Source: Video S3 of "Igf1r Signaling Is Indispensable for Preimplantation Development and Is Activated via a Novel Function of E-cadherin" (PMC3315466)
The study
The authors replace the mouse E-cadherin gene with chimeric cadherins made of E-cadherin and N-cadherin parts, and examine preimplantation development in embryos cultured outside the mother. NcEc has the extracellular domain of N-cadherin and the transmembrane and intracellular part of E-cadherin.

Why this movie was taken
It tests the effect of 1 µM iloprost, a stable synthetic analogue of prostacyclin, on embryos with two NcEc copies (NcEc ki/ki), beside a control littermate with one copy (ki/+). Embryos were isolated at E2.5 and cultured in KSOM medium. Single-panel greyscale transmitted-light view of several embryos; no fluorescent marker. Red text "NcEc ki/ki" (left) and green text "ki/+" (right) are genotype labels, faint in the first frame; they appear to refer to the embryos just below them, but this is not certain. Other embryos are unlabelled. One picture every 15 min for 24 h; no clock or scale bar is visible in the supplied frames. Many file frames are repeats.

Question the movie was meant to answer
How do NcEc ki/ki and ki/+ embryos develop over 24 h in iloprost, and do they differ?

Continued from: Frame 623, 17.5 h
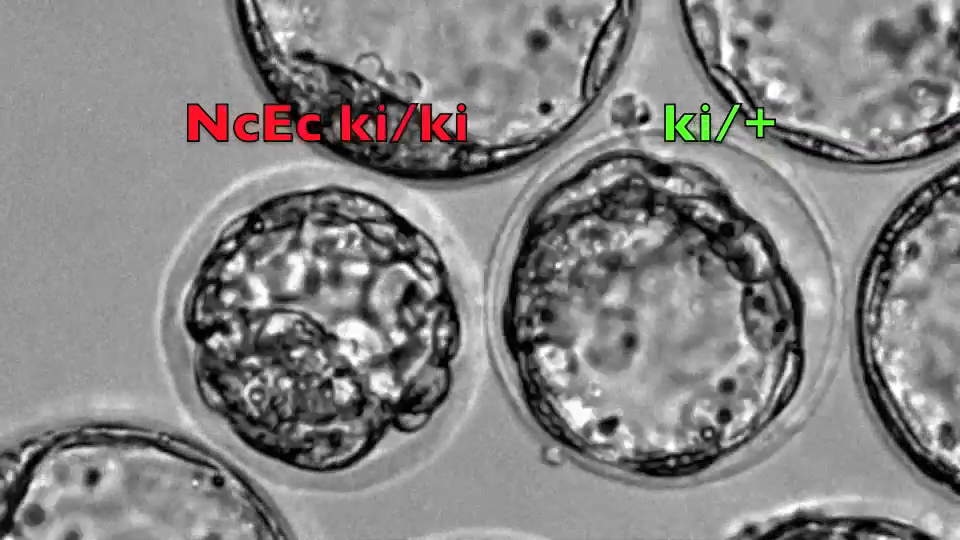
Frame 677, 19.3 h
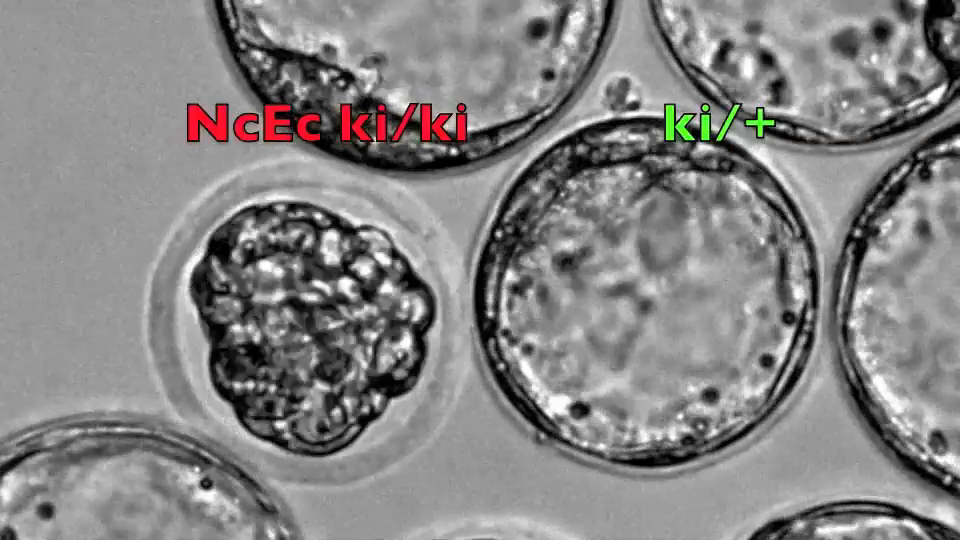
The ki/ki trophectoderm can still pump and reseal, but its seal fails both when slack and when stretched. Already lobed, the embryo abruptly loses about 8% of its diameter at 18.0 h, keeping a reduced cavity. It then refills over nearly an hour to a smooth, round blastocyst at 19.0 h, with a clear cavity and the granular mass standing out as a dome. By 19.3 h it has collapsed: its diameter has fallen by about 16%, no cavity is distinct, and plump, rounded cells form a lobed mass inside a roomy zona. Slow filling and sudden loss fit steady ion-driven water entry ending in a junctional breach, but the loss at 18.0 h began in a slack embryo, so high cavity pressure alone cannot be the trigger. In other mouse blastocysts, cells rounding for division can trigger such leaks; contraction may then squeeze fluid out. The cells remain cohesive, so NcEc adhesion survives even though the barrier does not.

The ki/+ trophectoderm has resealed after its rupture: it widens steadily by about 12%, smooths and fills its zona again. Collapse itself therefore does not separate the genotypes; the ki/ki embryo's more frequent failures may.

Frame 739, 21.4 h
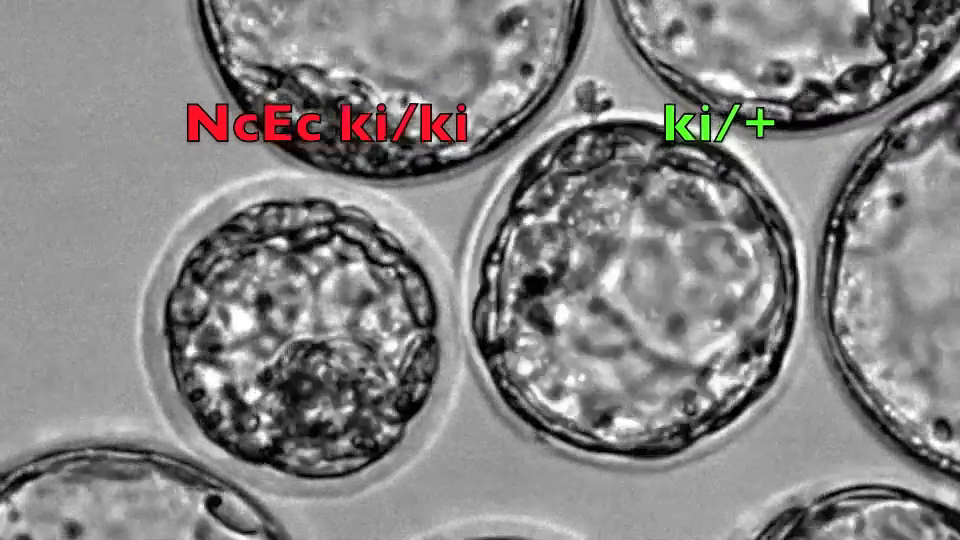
The ki/ki trophectoderm reseals and refills after its deepest collapse, so the breach was temporary. The cells tighten a little further, to a minimum at about 19.7 h. Clear spaces then open beneath the outer layer by 20.0 to 20.3 h. By 21.0 h the embryo has widened by nearly a fifth from that minimum into an almost smooth sphere. By 21.4 h it has slipped back by about 2% with a scalloped rim. Recovery within little more than an hour suggests that NcEc junctions re-form and the ion pumps kept working. The granular mass reappears as a dome on the same side, so its cells evidently survive the cycle as a group, strengthening it as a candidate inner cell mass. The rim remains plump and the zona thick, unlike those of fully expanded neighbours. Repeated leakage probably prevents sustained stretching.

The ki/+ trophectoderm also loses volume twice. It narrows by about 4% at 19.8 h, pulling away from the zona in places, and refills by 21.0 h; it then narrows by about 6% by 21.4 h as its rim crinkles. Minor leaks or contractions could explain both. Polygonal outlines seen across its cavity from 19.8 h are probably trophectoderm cells viewed face-on.

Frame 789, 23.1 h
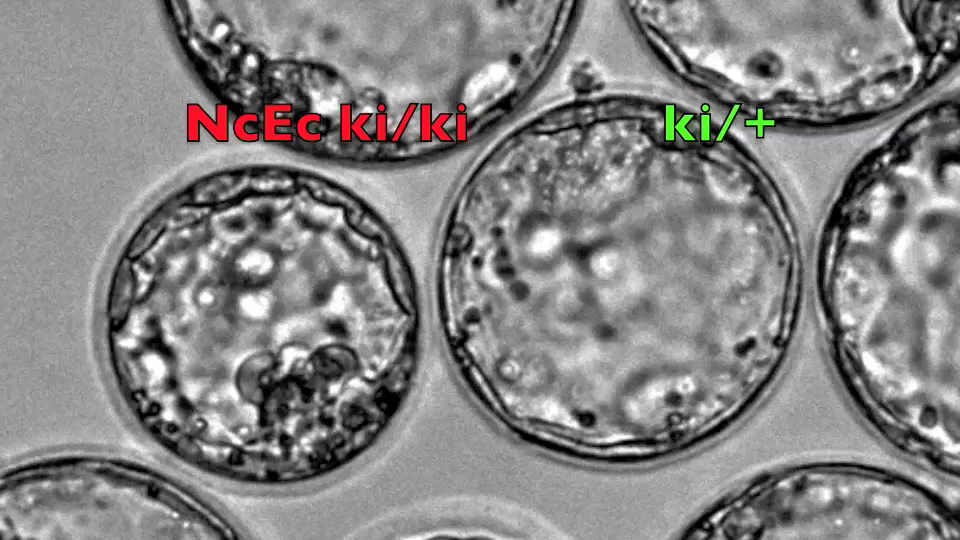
The ki/ki trophectoderm now pumps fluid behind a seal that holds, and the embryo regains the largest size it had reached at 14.3 h. It widens steadily by about 13% between 21.5 and 22.7 h, nearly closing the gap to its zona, then stays close to that size. The plump rim cells flatten into thin lenses as pressure stretches them. Earlier leakage therefore did not prevent this expansion, although another collapse remains possible. A face-on cell appears to round up at 22.8 h and is replaced by two bright spots by 23.1 h. This may be division without loss of the seal, but a focus change could look similar.

The candidate inner cell mass loses its smooth dome from about 21.7 h, and rounded cells or blebs bulge from it into the cavity. Weak cohesion, cell death or normal remodelling could explain this.

The ki/+ blastocyst widens by about 11% and its crinkled rim smooths, so its dip was temporary. Both genotypes expand in iloprost, but the ki/ki embryo remains smaller and thicker-walled.

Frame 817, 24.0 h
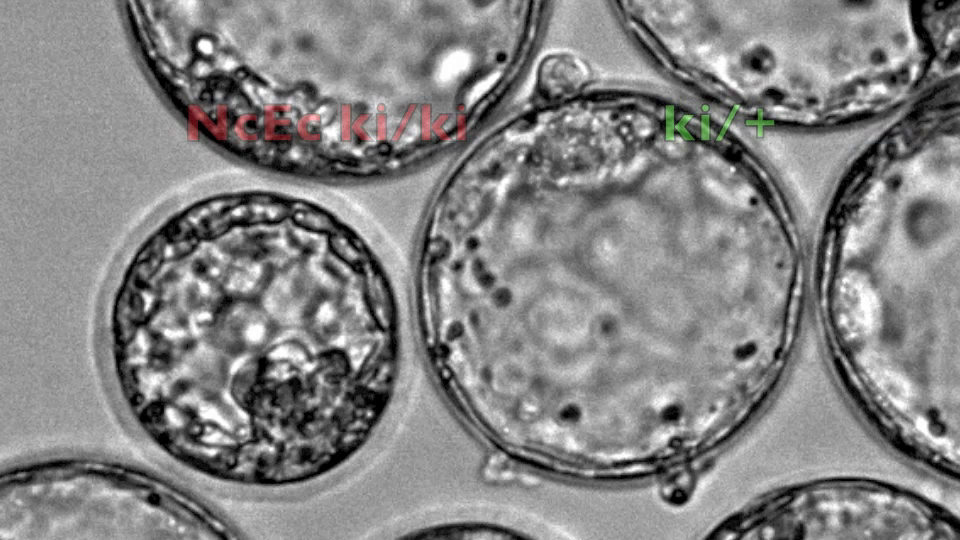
The ki/ki trophectoderm loses fluid again, soon after regaining its largest size. The embryo narrows by about 6 to 7% between 23.2 and 23.5 h, mostly in one step after 23.4 h, then holds that size without visible refilling. Its thin rim cells plump up into a chain of lenses and the gap beneath the zona reopens, but the contour stays nearly round and the cavity remains. A brief junctional leak or contraction that quickly reseals fits this partial loss better than epithelial failure. The granular mass stays on the same side, with rounded cells or blebs still at its border.

The ki/+ blastocyst widens by about 6% over a thin rim. The body on its zona swells into a clear vesicle by 24.0 h, and two more protrusions appear on the far side from 23.7 to 23.8 h. They are probably trophectoderm blebs forced through zona gaps, as before both earlier ruptures, but hatching is not yet visible.

In iloprost, then, the ki/ki embryo forms a blastocyst, later and less stably than its ki/+ neighbour. Without an untreated embryo here, this movie cannot credit the drug.

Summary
A mouse morula becomes a blastocyst when its outer cells seal and transport ions inward; water follows and inflates a cavity. Neither labelled embryo has a clear cavity at 0 h. The ki/+ embryo opens lumens by 1.0–1.5 h, merges them by about 4.5 h and expands. The ki/ki cells stay cohesive but repeatedly flatten and bulge. Small fluid-like pockets appear from about 8 h, cavitation starts at 10.7–11.8 h, and a dominant cavity is present by about 14 h.

Both embryos then cycle between filling and shrinking. The ki/+ blastocyst loses about 7% of its width by 14.7 h and 20% at 17.5 h, each time as trophectoderm blebs outside its zona apparently burst, with smaller losses at 19.8 and 21.2 h; it recovers from all four. The ki/ki blastocyst shrinks at 14.5, 16.3, 16.9–17.5, 18.0, 19.2–19.3 and 23.5 h. It partly refills after 14.5 h, barely after 16.3 h and not before the 18.0 h loss, but it rebuilds a round blastocyst by 19.0 h and again by 21.0–22.7 h. Its NcEc cells therefore adhere and can hold fluid, but not lastingly. At 24 h it is about three-quarters as wide as the ki/+ embryo.

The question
The movie answers partly. Both embryos form blastocysts in iloprost, but the ki/ki embryo cavitates about 9 h later, shrinks somewhat more often and ends smaller, with a plumper rim and thicker zona. The 0.0 h frame shows two cavity-free morulae; 9.4 h shows the delay, 15.1 h the ki/ki blastocyst, 17.5 h the ki/+ collapse, and 24.0 h the size difference.

This movie has no untreated ki/ki embryo. In the study's untreated Video S2, an NcEc ki/ki embryo never opens a stable cavity and loosens into rounded cells while its ki/+ neighbour expands. That contrast fits a benefit of iloprost, but it compares single embryos from different dishes and starting stages. One embryo per genotype, with somewhat uncertain label assignment, cannot separate genotype from individual variation. Brightfield cannot establish trophectoderm or inner cell mass identity, and hatching is not seen. The file holds 144 distinct pictures, which fit 24 h at 10 min but would span 36 h at the stated 15 min, so durations are less certain than order and size.

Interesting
1. The ki/ki embryo usually fills slowly and shrinks suddenly (14.5, 16.3, 18.0, 19.3 and 23.5 h). Weak NcEc junctions, contraction or cell division may trigger the leaks; the 18.0 h loss starts from a slack, lobed embryo, so high pressure alone is not needed. The pattern is clear; the cause is uncertain. Measure cavity pressure while imaging dextran leakage, ZO-1, myosin and chromosomes in several embryos per genotype.

2. The ki/ki outer cells smooth by 12.4 h and stay nearly smooth after the losses at 16.3 and 23.5 h, but bulge again when the embryo gets smaller still (17.5 and 19.3 h). Fluid pressure may maintain flattening that NcEc adhesion alone cannot. I am moderately confident of the link, but contraction could cause both changes. Puncture or reinflate the cavity, with and without myosin inhibition, and measure contact angles.

3. The ki/+ trophectoderm probably herniates through its zona: vesicles swell before the 14.7 and 17.5 h losses and shrink to remnants with them, and protrusions return by 24.0 h. Herniation may vent pressure or precede hatching; in the study's Igf1 movie (Video S6), a similar body on a ki/+ zona precedes hatching from about the same side. I am fairly confident for the large vesicles, less so for the smaller bodies. Image membrane-labelled cells with a fluorescent zona in 3D beyond 24 h.

